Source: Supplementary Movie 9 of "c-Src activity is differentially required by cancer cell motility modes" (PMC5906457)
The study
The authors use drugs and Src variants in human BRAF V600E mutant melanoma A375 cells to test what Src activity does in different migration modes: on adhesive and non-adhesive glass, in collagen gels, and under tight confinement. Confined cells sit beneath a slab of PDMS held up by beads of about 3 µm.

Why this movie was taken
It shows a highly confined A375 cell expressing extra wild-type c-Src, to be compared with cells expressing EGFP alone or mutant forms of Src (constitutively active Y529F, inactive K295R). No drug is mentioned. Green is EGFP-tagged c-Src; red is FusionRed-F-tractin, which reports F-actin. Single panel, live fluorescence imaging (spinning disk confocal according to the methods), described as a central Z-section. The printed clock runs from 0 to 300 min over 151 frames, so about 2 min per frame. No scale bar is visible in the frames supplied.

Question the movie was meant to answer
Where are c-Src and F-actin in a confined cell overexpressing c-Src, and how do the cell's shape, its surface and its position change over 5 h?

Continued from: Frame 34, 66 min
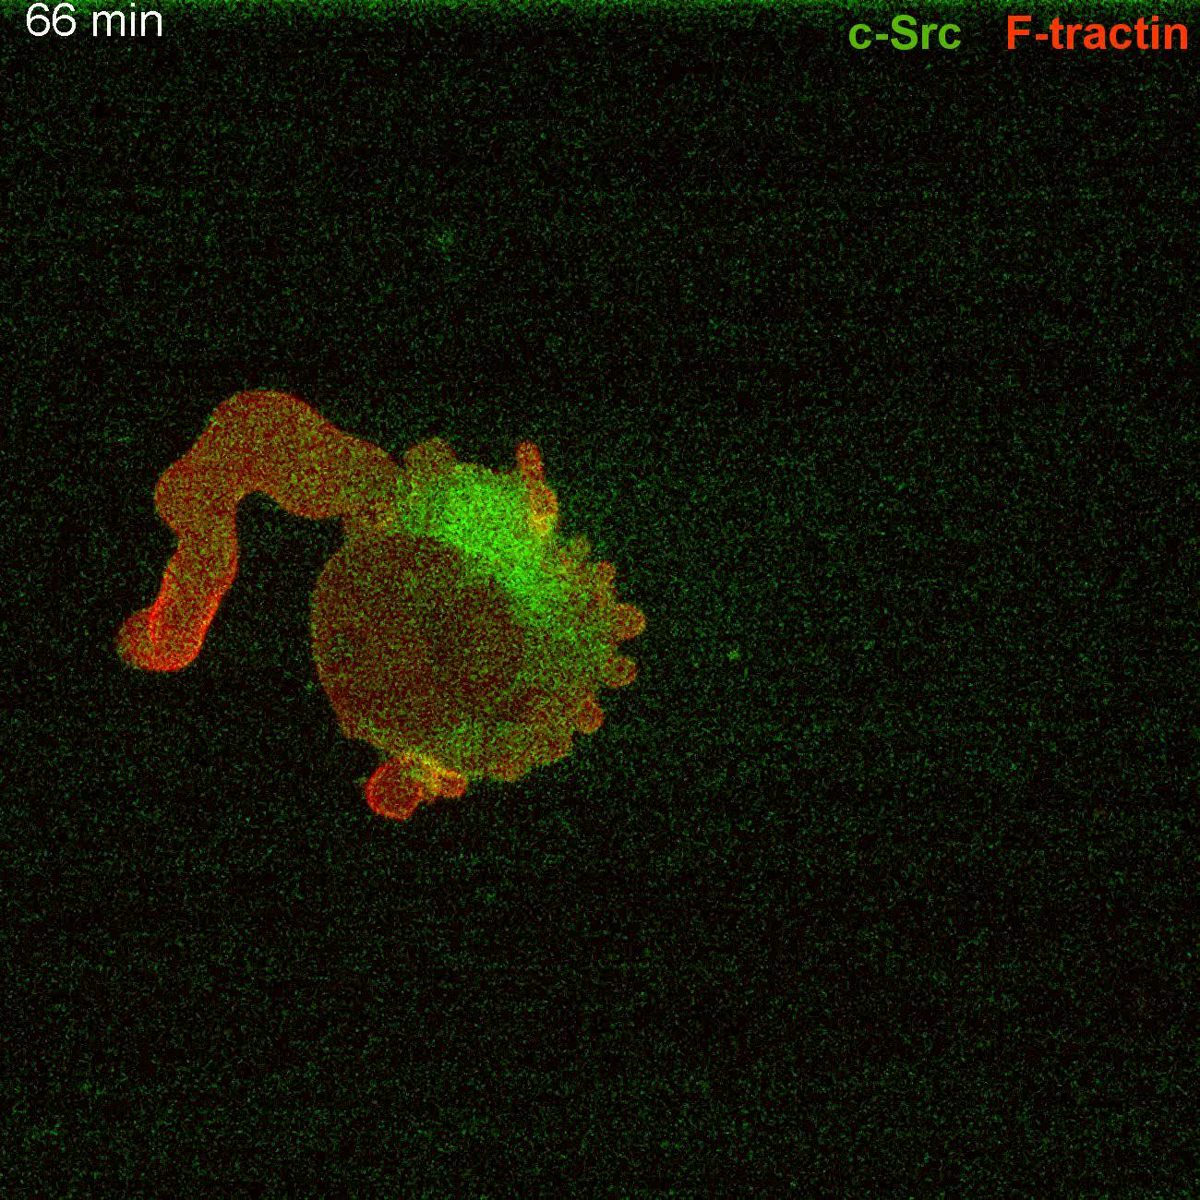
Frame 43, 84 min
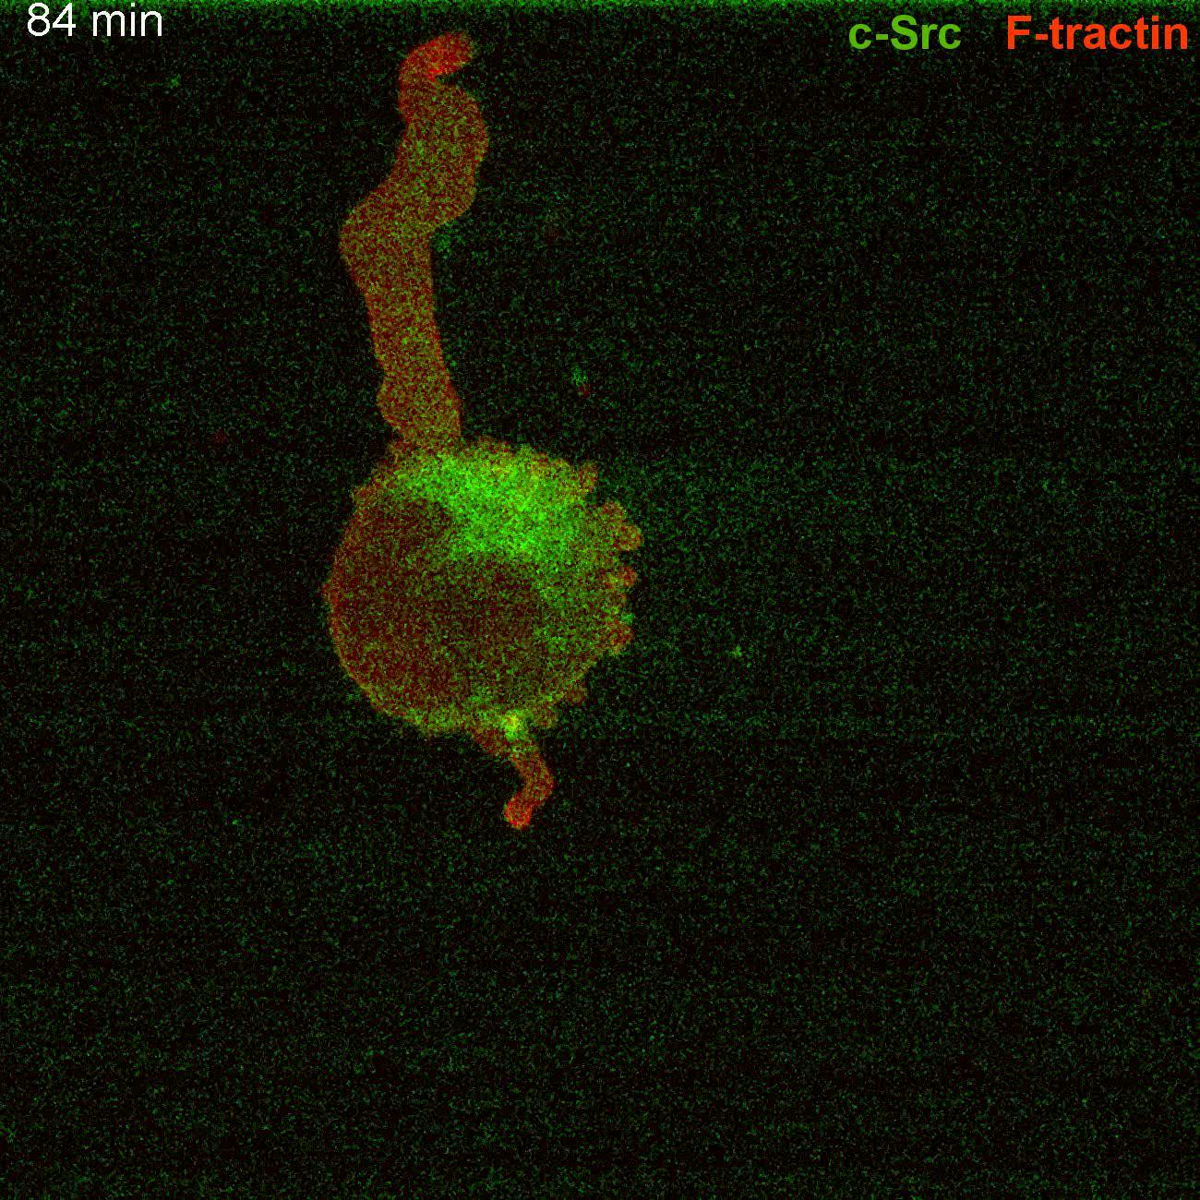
The cell turns its newest outlet into another long-lived tube, much longer than at 66 min, but still gains little ground. The tube swings outward by 68 min, arches over the c-Src-rich cap at 72 min, then re-extends away from the body. Nested F-actin arcs near its tip at 68 and 72 min fit repeated budding past older cortex.

At 78 min the neck tapers to almost nothing, yet by 80 min it is broad again. A ring of contracting cortex could throttle it reversibly, with a thin connection probably persisting, perhaps outside this optical section. Such a neck would limit exchange with the body. It does not explain the poor travel, because leader blebs of migrating A375 cells also have narrow necks that trap their contents (PMC4522647); what this tube lacks is a steady shape and direction.

The body becomes rounder and slightly smaller, mainly by drawing in its edge opposite the tube, consistent with cytoplasm moving into the tube; the nucleus shifts only slightly.

Opposite, short lobes come and go, leaving a thin, bent process by 84 min. c-Src brightens in a spot at its base, while the old tube's remnant is no longer distinct. This again suits crowded membrane, but c-Src-bearing vesicles are possible.

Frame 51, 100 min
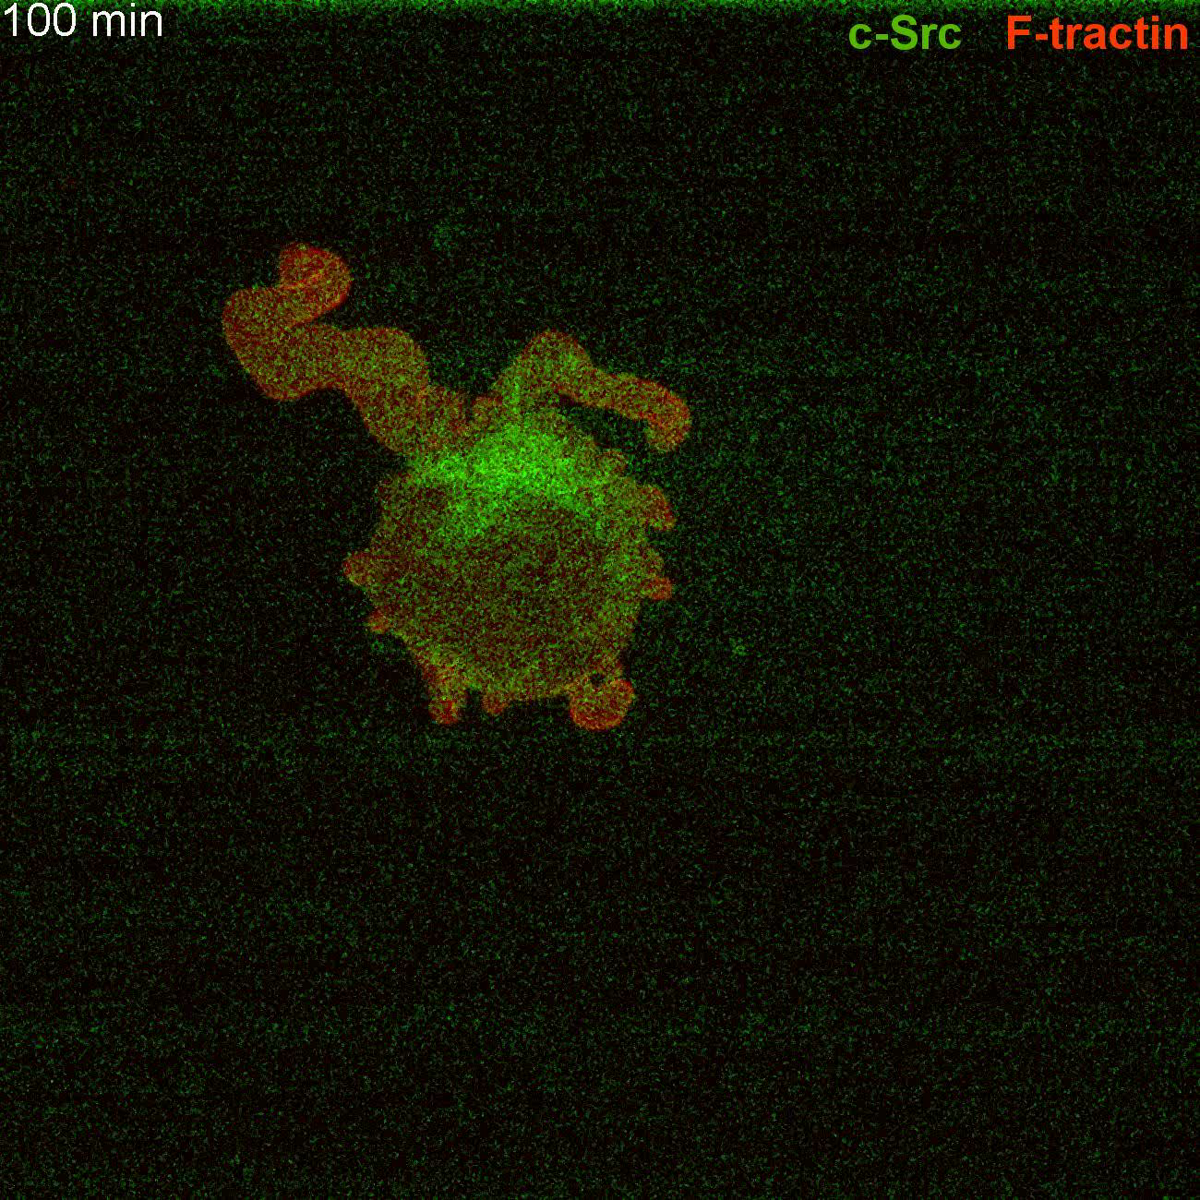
The cell stops feeding a single outlet and divides its outflow again. The long tube buckles into an S by 90 min, its neck still narrow, then becomes two broad lobes by 94 min, which suggests that the cortex shortened it while much of its cytoplasm stayed inside. At 96 min a slender looped process runs beside the broad lobe, from the same shoulder. By 98 min the lobe has shrunk to a ball while the process has an F-actin-dense tip, and by 100 min only a twisted chain remains. The old tube was therefore apparently emptied as a neighbour filled, either a new bleb or a side bud of its own base.

At 94 min a weakly F-actin-rimmed bleb opens on the shoulder beside the c-Src-rich cap. It is gone by 98 min, when a thin process rises from the cap itself; by 100 min this is longer, wider and bent. A c-Src-rich streak enters its base, probably organelles or cytoplasm carried in from the cap rather than recruitment to the membrane.

Opposite, the single process gives way to several short lobes and the c-Src spot fades. Blebs return beside the nucleus, as expected if pressure is again vented all round; the body shifts only slightly.

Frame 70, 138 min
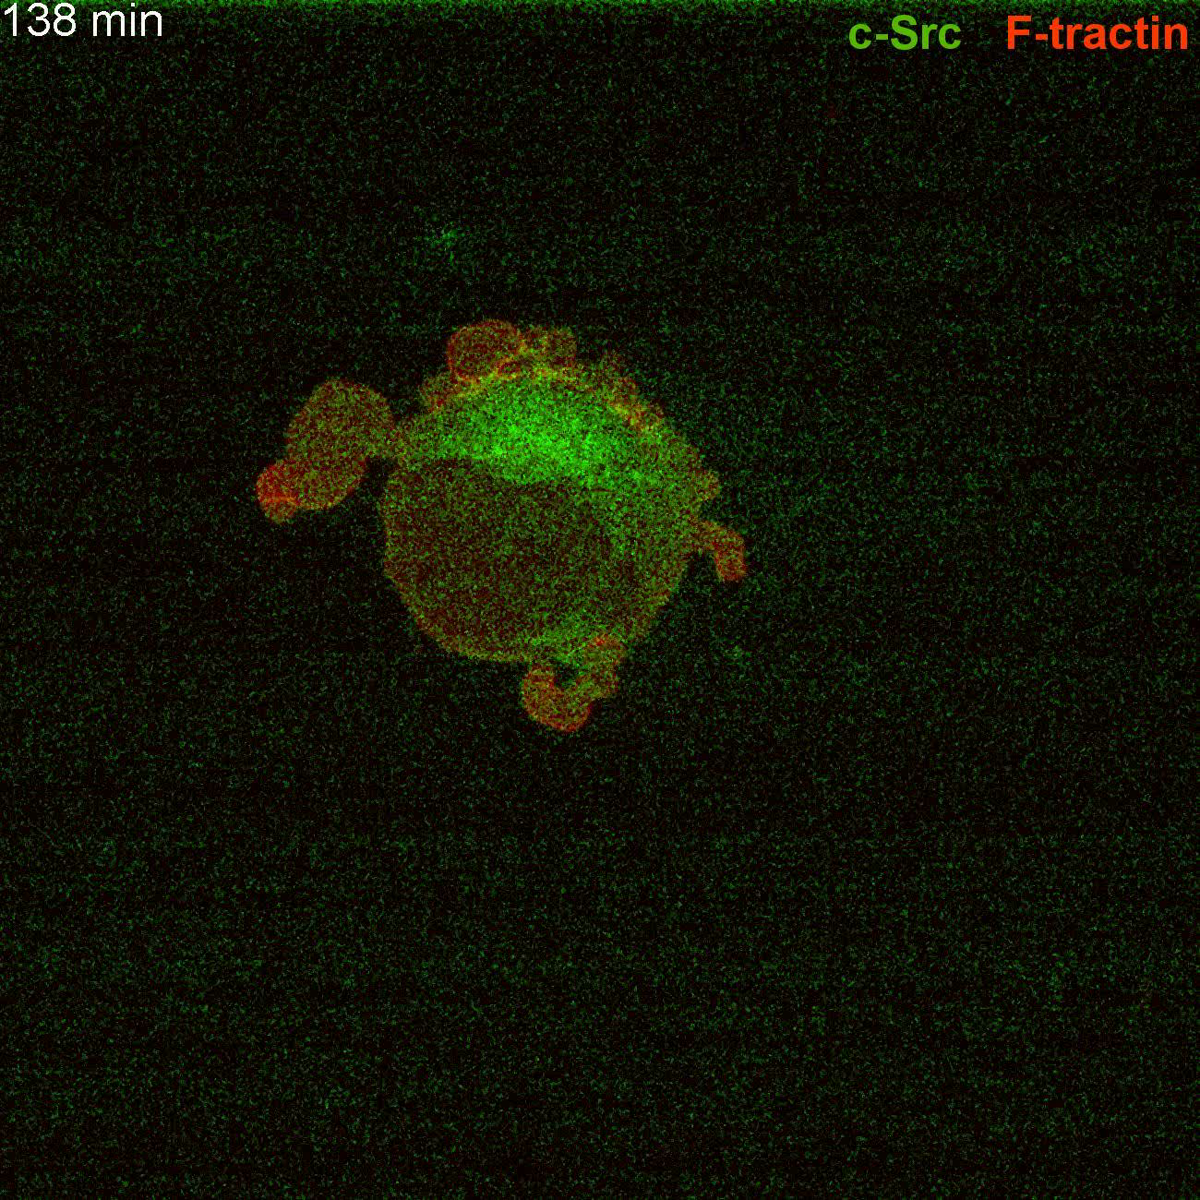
The cell gives up its long tube and vents through short-lived outlets, mostly on the c-Src-rich side. By 112 min the tube is one broad lobe, the cap process is a stub and a large lobe fills the opposite shoulder. At 116 min the broad lobe has dwindled while a slender process extends from the same shoulder; by 118 min that process is a long tube and the lobe is gone, another handover between neighbours. The new tube folds by 122 min. The opposite lobe is a necked ball at 120 min and gone by 126. Other lobes rise beside the cap and shrink, leaving small blebs there at 138 min and a two-lobed, F-actin-dense-tipped remnant on a thin neck.

The body rounds and widens slightly, as expected if retracting cortex returns cytoplasm. The nucleus sits against a smooth edge, while blebs cluster where a cytoplasmic crescent remains. The nucleus may block fluid supply to that edge, or the cortex there may be stronger; a small lobe on that edge at 126-130 min shows that any block is incomplete. Drift toward the cap is only about a tenth of the body's width.

c-Src also collects at the base of the folded lobe opposite. Its F-actin overlap now follows arcs beneath the cap blebs, so it is not confined to shrunken lobes; old cortex lying against c-Src-rich cytoplasm could explain it.

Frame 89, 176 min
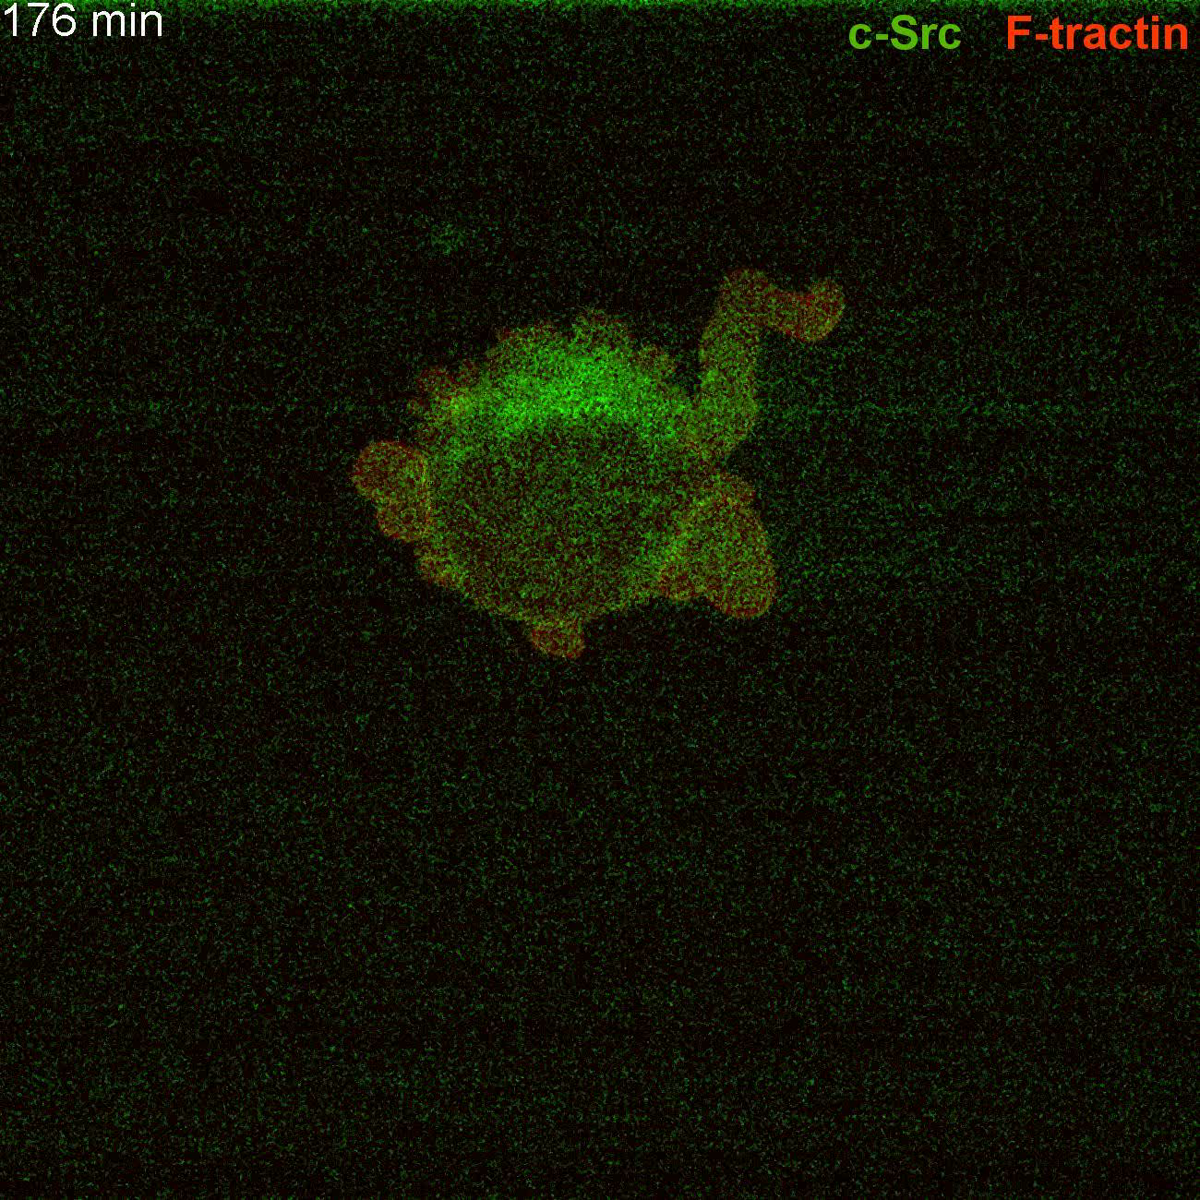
The cell now runs rival outlets on opposite flanks, and their unequal growth yields almost no travel. One flank first opens a lobe against the previously smooth edge beside the nucleus: a thin process lies along it at 142 min, becomes a large broad-based lobe by 146 and is a small bump by 150. Above it, a process is long and thin at 150 min, a broad lobe at 156, a thin remnant with a swollen base at 164, and a round lobe again at 170. Contraction of a rebuilt cortex followed by refilling would explain this, although sampling gaps could hide replacement by new blebs. On the other flank, a round lobe becomes a long, F-actin-dense-tipped tube by 156 min and folds into a loop by 170, when a second tube starts from the shoulder; by 176 a broad lobe remains beside it.

The body shifts only about a seventh of its width toward the cap. The nucleus is more centred and a small bleb opens on its formerly smooth edge. That alone would fit fluid having been blocked by the nucleus, but the large lobe on the nuclear flank at 146 min makes the idea weak.

c-Src keeps its cap. A fainter streak lies between nucleus and broad lobe, probably squeezed c-Src-bearing cytoplasm or overlapped membrane.

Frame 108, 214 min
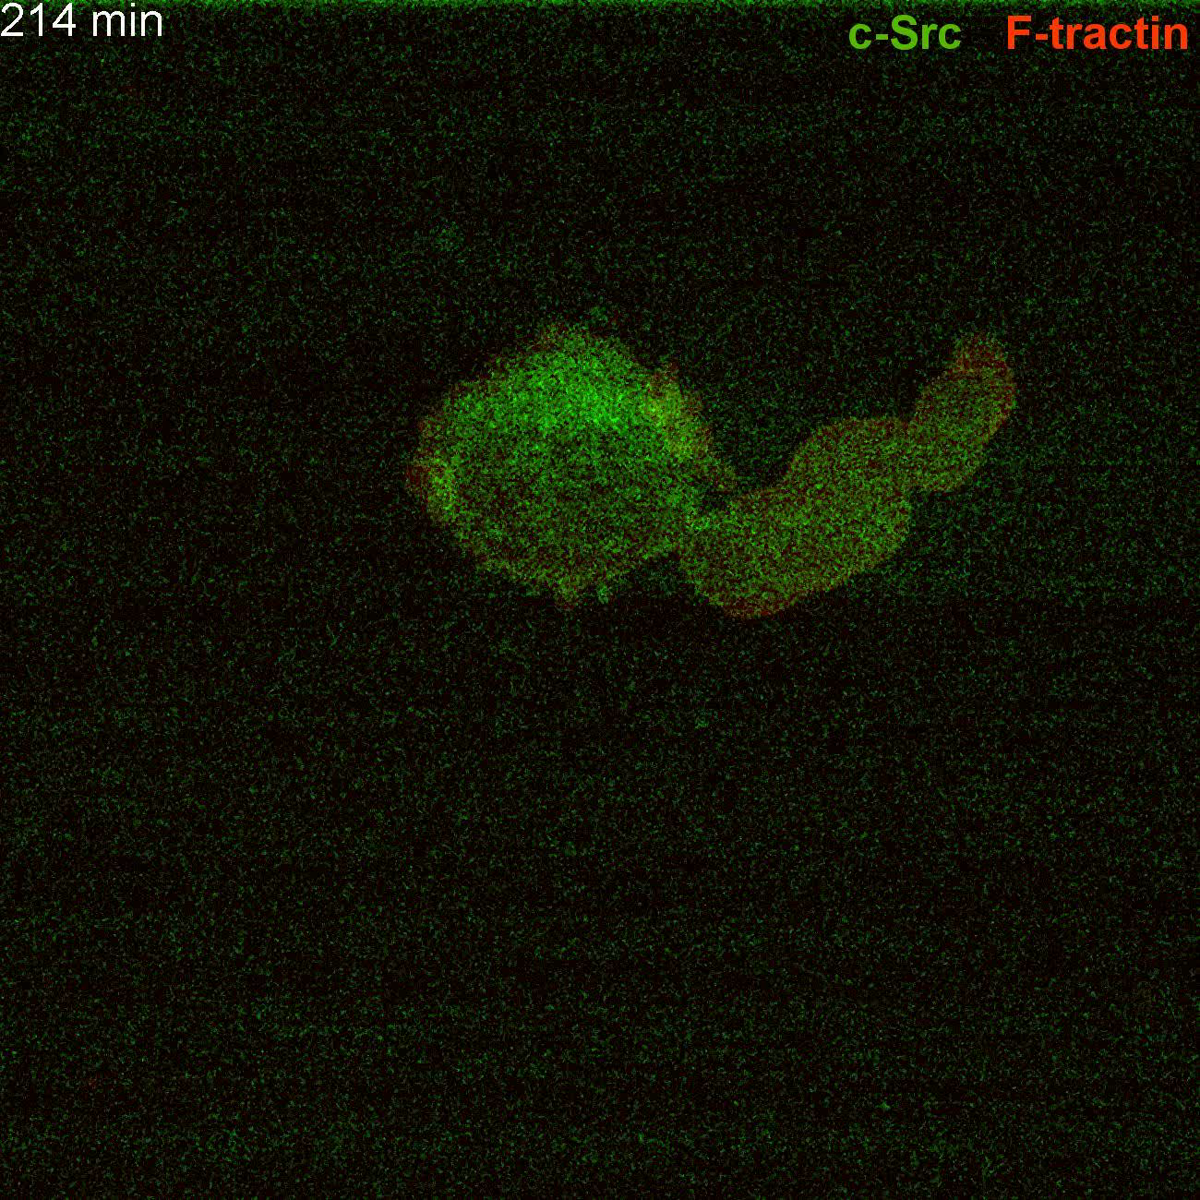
The cell resolves the contest between its outlets again, with one huge tube replacing its rivals but not towing the body. The shoulder tube swells and arches over the c-Src-rich cap by 188 min. By 196 min only a thin F-actin-rich remnant is left at the shoulder, while a necked process rises from the cap and a curved tube extends from the flank, where only a small round lobe had been. Cytoplasm was probably rerouted through the body.

The cap process then shrinks. The flank tube has a broad base at 202 min and a narrow neck by 208 min, when it is longest. A single large, nucleus-free bleb on a thin neck, with a rounder body, is the outline described for leader blebs in confined A375 cells (PMC4522647), so the cell now has the shape without yet the travel. By 214 min the tube is shorter, wider and swung toward the cap side, suggesting weak anchorage and contraction without emptying. The body is smaller and rounder but barely displaced, consistent with volume moving into the tube, which now holds over two-fifths of the cell's projected area.

c-Src keeps its cap and overlaps F-actin at the shoulder remnant, favouring crowded membrane. The nucleus is less sharply outlined, possibly because the body thickened or focus shifted.

